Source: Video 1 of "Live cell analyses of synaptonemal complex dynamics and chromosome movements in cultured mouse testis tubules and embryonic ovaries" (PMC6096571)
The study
The authors made transgenic mice expressing mCherry-tagged SYCP3, a protein of the chromosome axes (axial/lateral elements of the synaptonemal complex) in meiotic prophase. They culture embryonic ovaries or testis tubule fragments in a basement membrane gel and film meiotic cells inside the tissue.

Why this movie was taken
It is one of several recordings of groups of oocytes in cultured ovaries. It shows two oocytes at leptotene (early meiotic prophase), described as sharing one cyst, in an ovary from an E16.5 embryo kept at 37 °C. The signal, shown in grey, is mCherry-SYCP3 on the chromosome axes; the caption does not name the transgene, but the text says the N-terminal fusion (CSYCP), on a wild-type background, was mainly used for live imaging. Confocal, one single plane, one frame every 2 s for about 2 min, with the clock printed at top left. No scale bar is given.

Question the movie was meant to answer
How, if at all, do the two nuclei and the labelled chromosome axes inside them move over about two minutes, and how do the two nuclei compare in behaviour and appearance?

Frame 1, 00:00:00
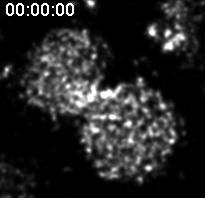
Two oocytes, described as sisters in one cyst, have entered meiotic prophase and are building protein axes along their chromosomes. Cysts form when germ cells divide without fully separating, leaving cytoplasmic bridges that help neighbours progress nearly in step. At leptotene, SYCP3 joins cohesin-based axes that organise each chromosome into loops and support recombination, before homologues synapse. From other work, telomeres attach to the nuclear envelope, where SUN1 and KASH5 link them to dynein on cytoplasmic microtubules; that pulling stirs chromosomes and can turn the whole nucleus, helping homologues find each other. Filming every 2 s asks whether the axes move individually or with the nucleus, and whether the two nuclei behave alike.

Both nuclei fit early axis assembly: mCherry-SYCP3 forms many dots and short pieces throughout, without long continuous threads, although one optical plane also cuts threads into dots. The lower nucleus has crisper, more separate foci; its upper neighbour has a finer, hazier texture, perhaps from slightly earlier assembly, a different depth or motion blur. The brightest SYCP3 lies where the nuclei meet, as clumps that could be clustered axes or protein aggregates near the envelope. A single frame cannot yet show movement.

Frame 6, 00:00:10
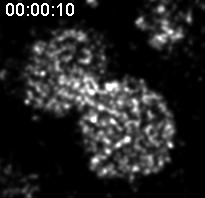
Within ten seconds, the lower oocyte's chromosome axes move largely together, as its nucleus turns inside an outline that hardly shifts. Its interior SYCP3 pattern can be matched from frame to frame: it rocks by up to about 8 degrees until 8 s, then turns about 12 degrees clockwise as viewed. That explains why the line of SYCP3 near its partner ends more tilted, while a bright focus near the middle of the nucleus stays almost in place. The upper nucleus also rocks, by up to about 7 degrees, and the clumps where the nuclei meet persist while changing shape.

The turn is not the whole story. Many fine dots still differ between frames, which noise, tilt or independent movement of axes could each explain; new axis assembly is unlikely to be so fast. From other work, germ-cell nuclei in cultured ovaries of similar age rotate at variable speed and in several directions (PMC13226715). Dynein pulling on envelope-attached telomeres is a plausible driver, but neither is labelled. The upper nucleus now resolves arcs and foci too, so its earlier haze is weak evidence for a stage difference.

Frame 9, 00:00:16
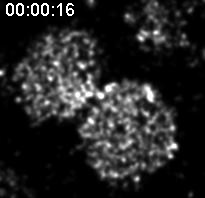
The two oocyte nuclei now turn in opposite senses: the upper one by about 14 degrees clockwise as viewed, the lower one by about 12 degrees anticlockwise, both mostly after 12 s. Each nucleus is therefore being driven separately, and stage rotation cannot explain it. The upper nucleus's outline also shifts away from its partner by nearly a tenth of its diameter, mostly in the last two seconds, while the lower nucleus stays nearly in place. A neighbouring germ cell drifts too, but a bright spot beside the upper nucleus hardly moves. Cytoskeletal pulling on the envelopes, a shape change or tissue movement could contribute; one plane cannot separate these from tilt.

SYCP3-poor space now separates most of the two nuclei, although bright clumps persist where they nearly touch. Inside the lower nucleus, the central focus shortens to a rod and then fades into the fine network, while a bright elongated clump appears at the nuclear edge by 16 s. Axes or aggregates entering and leaving the plane explain this better than assembly or loss of SYCP3 within seconds.

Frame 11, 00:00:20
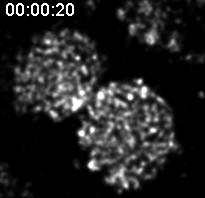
The oocyte nuclei continue their counter-turn to 18 s, the upper by about 12 degrees clockwise and the lower by about 10 degrees anticlockwise, and then almost stop turning. Their facing surfaces therefore move the same way, and the SYCP3 clumps on both faces shift with them. The near-continuous chain across the contact at 16 s resolves by 20 s into a compact mass in the upper nucleus and a separate spot in the lower one. This weakens any idea of axis material joining the nuclei. The clumps are probably bundled axes or aggregates at the envelope.

The upper nucleus roughly holds its new position. The lower nucleus deforms: its far end bulges outward, carrying hooked SYCP3 segments, one of which may be the same at 18 and 20 s. Its edge clump persists but rounds up, then elongates beside smaller foci. Cortical forces could do this, as could tilt; in mouse spermatocytes, changes of nuclear shape depend more on actin, and chromosome movement on microtubules (PMC4263375). A neighbouring germ cell drifts independently, so the tissue is not moving as one sheet.

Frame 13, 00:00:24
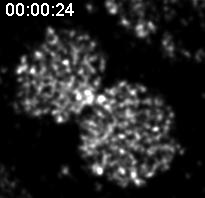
The two oocyte nuclei now close part of the gap between their bright SYCP3 clumps, chiefly because the upper nucleus's clump moves toward the contact while its partner's spot stays almost fixed. It looks like a pair of foci by 22 s and lies next to that spot by 24 s, though the two remain distinguishable. The upper nucleus's partner-facing edge advances too, so its earlier shift away is partly reversed. A neighbouring germ cell drifts the opposite way, arguing against stage motion.

In the lower nucleus, the edge clump slides about a tenth of a nuclear diameter along the rim in two seconds, then nearly stops, while a focus on the opposite side hardly moves. Such unequal motion fits local pulling on envelope-attached axes better than rigid rotation, though tilt could contribute. Near its partner, a short segment present throughout probably belongs to the curved axis visible at 24 s. That axis borders fine parallel strands; whether they mark aligned axes or motion during scanning is uncertain.

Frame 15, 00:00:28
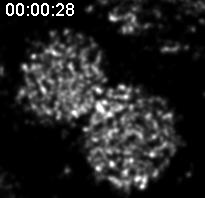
The lower oocyte nucleus turns about 12 degrees anticlockwise between 24 and 26 s, then swings back by about 4 degrees; the upper nucleus turns about 10 degrees clockwise in the last two seconds. Interior axes move with these turns. The paired SYCP3 clumps separate in their behaviour: at 26 s they form one cluster as the lower nucleus's spot shifts toward its partner's clump, but by 28 s the upper clump has dispersed or left the plane, while a bright elongated clump remains in the lower nucleus. Their closeness was therefore brief, giving little support to a stable link between the nuclei.

In the lower nucleus, a curved axis near the centre keeps roughly its place from 26 to 28 s, while the fine parallel strands vanish within two seconds. An edge clump may have slid along the rim in the sense of the turn, but another focus near its old site makes that match uncertain.

Both nuclei change outline only slightly, and a spot outside them hardly moves. A segment in a neighbouring germ cell swings about a quarter turn, suggesting movement there too, probably under cytoskeletal force.

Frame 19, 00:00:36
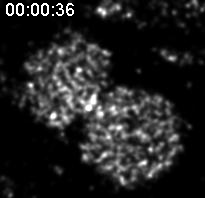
The oocytes keep gathering SYCP3 where the nuclei face each other. The upper nucleus's clump reappears at 30 s, spreads into a broad patch at 32 s, forms a near-continuous chain with its partner's spot at 34 s, then resolves by 36 s into a paired mass beside that separate spot. My earlier reading of the clumps' closeness as brief was too strong: it recurs, though a physical link remains unsupported. The persistent location suggests that axes or aggregates stay at that face, possibly by envelope attachment, while tilt or local pulling reshapes their optical section.

The upper nucleus rocks, turning about 13 degrees anticlockwise and then about 8 back, while the lower one creeps only about 7 degrees anticlockwise. Much of the interior pattern can be followed through these steps, yet single structures still come and go: the lower nucleus's central curve is gone by 30 s and its far-rim cluster by 32 s, as that nucleus becomes slightly wider and flatter. The upper nucleus reveals long, fine threads at 36 s, perhaps continuing a beaded row seen at 34 s. Both nuclei therefore contain extended axes, further weakening the case for a stage difference.

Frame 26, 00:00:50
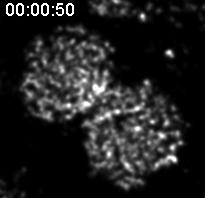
The upper oocyte's SYCP3 clump travels along the side facing its partner. It starts as a paired mass, stretches into a chain at 38-40 s, becomes compact further along by 44 s and then nearly stops, having covered about a sixth of a nuclear diameter. The nucleus shifts slightly the same way and its interior rocks by a few degrees with almost no net turn, so the clump slides past other axes instead of riding a rotation. Envelope-attached axes being towed by dynein would fit, though attachment is not visible. My earlier suggestion that the clumps stay at this face still holds, but they can slide along it.

In the lower nucleus, a beaded SYCP3 line parallel to that face shows at 38-40 s, is unclear at 44 s, then persists from 46 to 50 s, spanning nearly half the nucleus. It could be one long axis or several end to end. After a slow creep, this nucleus begins a faster anticlockwise turn at 46 s, about 19 degrees by 50 s: the beaded line tilts, and strands bulging at the far end swing, in the same sense. Interior and rim therefore turn together, although tilt may add to the change.

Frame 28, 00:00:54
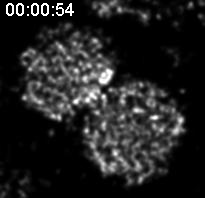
The lower oocyte nucleus keeps turning fast, by about 30 degrees anticlockwise as viewed in four seconds, and the upper one joins it with about 10 degrees in the same sense after 52 s. In the lower nucleus, a bright rim clump travels with the turn, about a quarter to a third of a diameter, passing an intermediate position at 52 s; the interior pattern turns by the same angle, so this is a turn of most of the nuclear contents. In the upper nucleus, the SYCP3 clump slides a further seventh or so of a nuclear diameter along the partner-facing side, and a second patch and a hooked axis near the opposite rim shift in the same sense.

The outlines barely move, so forces acting along the envelopes are plausible; in mouse spermatocytes such rotation, present from leptotene/zygotene, needs microtubules (PMC4263375). The turn is not perfectly rigid or flat: the lower nucleus's beaded line breaks up by 52 s. The spot outside the nuclei also fades, so a change in focal depth may contribute.

By 54 s, the upper clump looks compact with a dimmer core, perhaps a looped axis bundle or an aggregate.

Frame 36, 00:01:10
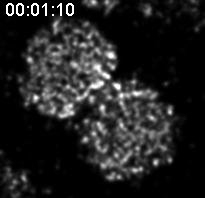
The lower oocyte nucleus turns in bursts, still anticlockwise: about 21 degrees by 58 s, a pause to 62 s, then roughly 28 degrees by 66 s, after which it stops. Bright rods appear progressively further along its rim in that sense, though their shapes change too much for sure matching of each one. The upper nucleus turns much less, under 10 degrees net. Its two clumps on the partner-facing side each advance about a seventh of a nuclear diameter by 60-62 s, then almost stop; that is further than its interior turns, so dynein-driven sliding along the envelope would fit better than rotation alone. The nuclei therefore share a direction for a time but not a speed.

The lower rods and a beaded arc hugging the rim at 62 s suggest that some axes lie against the envelope.

By 70 s the upper clump has opened into several rods pointing toward the contact, favouring bundled axes over a compact aggregate. Opposite them, two lower-nucleus axes seem to converge near the envelope. This could reflect clustered telomere attachments or overlap; a dark gap visible at 62 s again argues against a stable link between nuclei.

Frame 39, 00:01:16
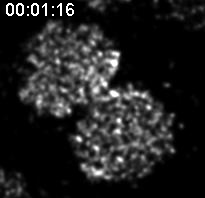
The lower oocyte briefly shows an axis arranged as if tethered to the envelope: at 72 s a thin, straight SYCP3 thread runs from the bright spot facing its partner into the interior, extending about a quarter of a nuclear diameter. A less continuous strand is there at 70 s, but by 74 s the thread is gone while the spot remains nearby. A held end with a swinging axis would fit telomere attachment, though no telomere is labelled and the spot could be overlapping axes.

The anticlockwise turning has stopped and slightly reversed. The upper nucleus turns clockwise by about 10 degrees, and the lower by several degrees until 74 s, when foci at its far rim slide in that sense, before it settles back. The lower nucleus also starts to move around its partner: its centre shifts by nearly a tenth of a diameter, and one edge advances by about a tenth while the opposite edge hardly moves. Such unequal edges mean the nucleus is deforming or tilting as it goes, possibly squeezed past its neighbour; cell boundaries are not visible. Its interior pattern can still be partly matched from frame to frame.

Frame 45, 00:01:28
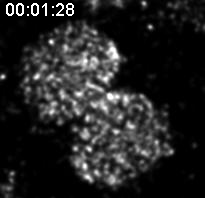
The upper oocyte nucleus resumes an anticlockwise turn, about 15 degrees by 1:22, and then holds. Its bright SYCP3 clump moves a little further round the rim, away from the contact, loosens into a row of foci by 1:22-1:26 and looks compact again at 1:28. The lower nucleus turns less, about 7 degrees at first and little net after that, while its SYCP3 spot facing the partner stays almost fixed for all twelve seconds. That persistence makes chance overlap of passing axes less likely and favours a bundle or aggregate held at the envelope. Interior patterns in both nuclei remain partly matchable between frames once the turns are allowed for.

At 1:22 an SYCP3-poor cleft cuts the upper nucleus into two lobes, and it is gone by 1:24. A brief envelope fold or a gap between axes is possible, but a jolt during scanning could also do this. That nucleus's lower margin creeps outward by nearly a tenth of its diameter, narrowing the gap to its partner. At 1:28 a short, straight axis inside it points toward the partner's spot, while the lower nucleus shows curved axes; neither shows a link between the nuclei.

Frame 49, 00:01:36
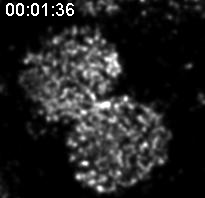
The oocyte axes at the contact lose the near-fixed hold seen in the last interval, as the lower nucleus turns about 13 degrees anticlockwise between 1:30 and 1:34. The SYCP3 mass there lengthens from a spot into a rod by 1:30, bends into a hook at 1:32, travels about a sixth of a nuclear diameter by 1:34 in the sense of that turn, then partly returns. The rod therefore probably rides largely with the nucleus, and its bending supports bundled axes over a rigid aggregate; my earlier idea of stable anchoring was too strong. At 1:36 an upper-nucleus thread ends beside this rod, as a different-looking axis did at 1:28, but one plane cannot distinguish touching from overlap.

The upper nucleus turns the other way, about 10 degrees clockwise, and its rim clump shifts about a tenth of a diameter toward the contact and opens into a lattice. The lower nucleus shifts slightly away, while a spot outside moves oppositely, so stage drift is unlikely. By 1:36 curved axes line the lower nucleus's far rim, consistent with envelope association. Reversing cytoskeletal pulling on each nucleus would explain this, with tilt contributing.

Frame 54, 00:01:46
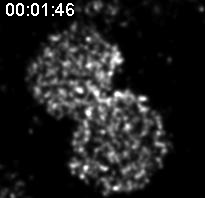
The lower oocyte nucleus reverses again: after slipping about 6 degrees anticlockwise by 1:38, it turns clockwise, roughly 20 degrees by 1:46 and fastest in the last two seconds. A bright focus near its rim stays within about a twentieth of a nuclear diameter of its place from 1:36 to 1:42, although it looks like a rod at 1:38 and cannot be followed confidently after that. Such a small out-and-back excursion is what this rocking predicts, so the focus probably rides with the nucleus and need not be held still at the envelope.

The upper nucleus first turns slightly anticlockwise, by about 7 degrees, and its rim clump creeps about a tenth of a diameter away from the contact by 1:44, undoing its last shift, while changing from a lattice to a curved rod and then a compact mass. The contact rod splits into a pair by 1:40 and scatters into foci by 1:42. By 1:46 a chain spans the contact again, as at 16 and 34 s. Its repeated break-up favours passing overlap over a lasting bridge.

The upper nucleus's sharp notch at 1:40 is gone by 1:42, so it could be a fold or a scanning jolt.

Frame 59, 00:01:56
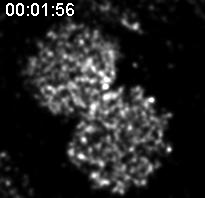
The lower oocyte nucleus continues its clockwise turn by about 11 degrees to 1:48, and probably further to 1:50, then shows little net turning. A beaded axis that lay along its flank at 1:46 swings the same way and runs inward from the contact at 1:48; a hook and then a spot near that site at 1:54-1:56 could be its held end. Curved axes persist at the far end from 1:54 to 1:56, and a bright rim focus protrudes slightly, consistent with envelope attachment and local pulling.

The upper nucleus does not clearly turn with it. Its rim clump stays high until 1:48, and by 1:50 bright SYCP3 lies nearly a fifth of a nuclear diameter nearer the contact; this could be the clump sliding back or a different bundle entering the plane. By 1:56 a chain of foci ends beside the partner's rod. A narrow dark gap remains there, and the contact chain has broken up and re-formed within these ten seconds, so a lasting bridge still lacks support.

A neighbouring germ cell's rod swings from steep to nearly level between 1:50 and 1:52, then roughly holds its place, so the motion is not unique to this pair. Burst-like, reversing movement describes both nuclei.

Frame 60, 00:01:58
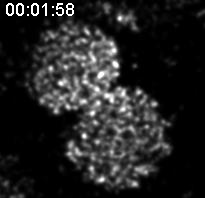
The lower oocyte nucleus makes a small turn, about 7 degrees clockwise as viewed, the same sense as its last large turn. Around its rim, likely matches for several SYCP3 foci step the same way by about a twelfth of a nuclear diameter or less: toward the contact on one flank, away from it on the other, and sideways along the far end. Its interior pattern fits the same turn, although loops newly visible there have no clear earlier match and one bright rim focus seems to stay put as the tip of an axis, so the turn is not perfectly rigid. Brief, reversing dynein pulling would fit, although two frames cannot exclude tilt.

The upper nucleus does not clearly join in. Its chain at the contact breaks up, leaving a compact focus further inside and separate rim foci. A different row of foci now leads to the partner's rod, which has bent into a hook. This rapid replacement again favours passing overlap over a lasting bridge.

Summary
In early meiotic prophase, oocytes build SYCP3-containing axes along their chromosomes. From other work, telomeres attached to the nuclear envelope are pulled by cytoplasmic dynein, stirring chromosomes so that homologues can meet. In this movie the contents of both leptotene nuclei move throughout, largely as reversing, burst-like turns of the whole nuclear pattern. After allowing for turning and shifting, the interior SYCP3 pattern matches the next frame in nearly every 2 s step. The lower nucleus turns most, by roughly 100 degrees anticlockwise between 0:46 and 1:06, then about 30 degrees clockwise from 1:38 to 1:48; the upper one mostly rocks by 5-15 degrees. Many fine dots still change each frame, from noise, tilt or independent movement, which one plane cannot separate. Some rim clumps also slide past their nucleus's interior, as in the upper nucleus at 0:36-0:50. Outlines bulge and shift by about a tenth of a diameter. Dynein pulling fits the turning and sliding; in spermatocytes, nuclear shape changes depend more on actin (PMC4263375). No motor, telomere or envelope is labelled here.

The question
The movie answers this partly. Axes move within seconds in both nuclei, and much of that movement is shared: inner and outer parts of a nucleus mostly turn by the same angle. Neither nucleus turns steadily. The two are not coupled: their step-by-step turns are uncorrelated, opposite at 0:12-0:18, in the same sense at 0:52-0:54. The lower nucleus turns more than the upper. They look alike, with dots, short rods and occasional long threads (0:36, 0:46-0:50, 1:58); the upper one's initial haze did not persist. One plane at 2 s intervals cannot follow individual axes for long, measure speeds in three dimensions or separate independent axis movement from tilt.

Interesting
1. *A large turn in one nucleus only.* From 0:46 to 1:06 the lower nucleus turns about 100 degrees in bursts while its partner turns little. Cyst mates may share a stage without sharing forces. Rotation at variable speed and in several directions is known in cultured fetal germ cells (PMC13226715). Sure of the turn, unsure of the driver. Test: volumes with telomere and microtubule labels, nocodazole, and SUN1 or KASH5 mutants.

2. *The pair swings.* The nuclei shift in opposite directions, tilting the line between their centres by about 15 degrees clockwise, nearly all between 1:06 and 1:36. They may be rolling past each other inside shared or touching cytoplasm. Sure of the shift, unsure of the cause. Test: label membranes and image volumes.

3. *SYCP3 clumps start at the contact.* Clumps face the partner early (0:00-0:24), but the upper nucleus's bright clump lies well round the rim by 1:28. Bundled axes with clustered telomeres are possible: in this study's zygotene recordings (Videos 3 and 4), axes sometimes gather toward neighbouring nuclei. Aggregates remain an alternative. Sure of the location, unsure of continuity or identity. Test: co-label telomeres and centrosomes, and stain endogenous SYCP3 in wild-type ovaries.

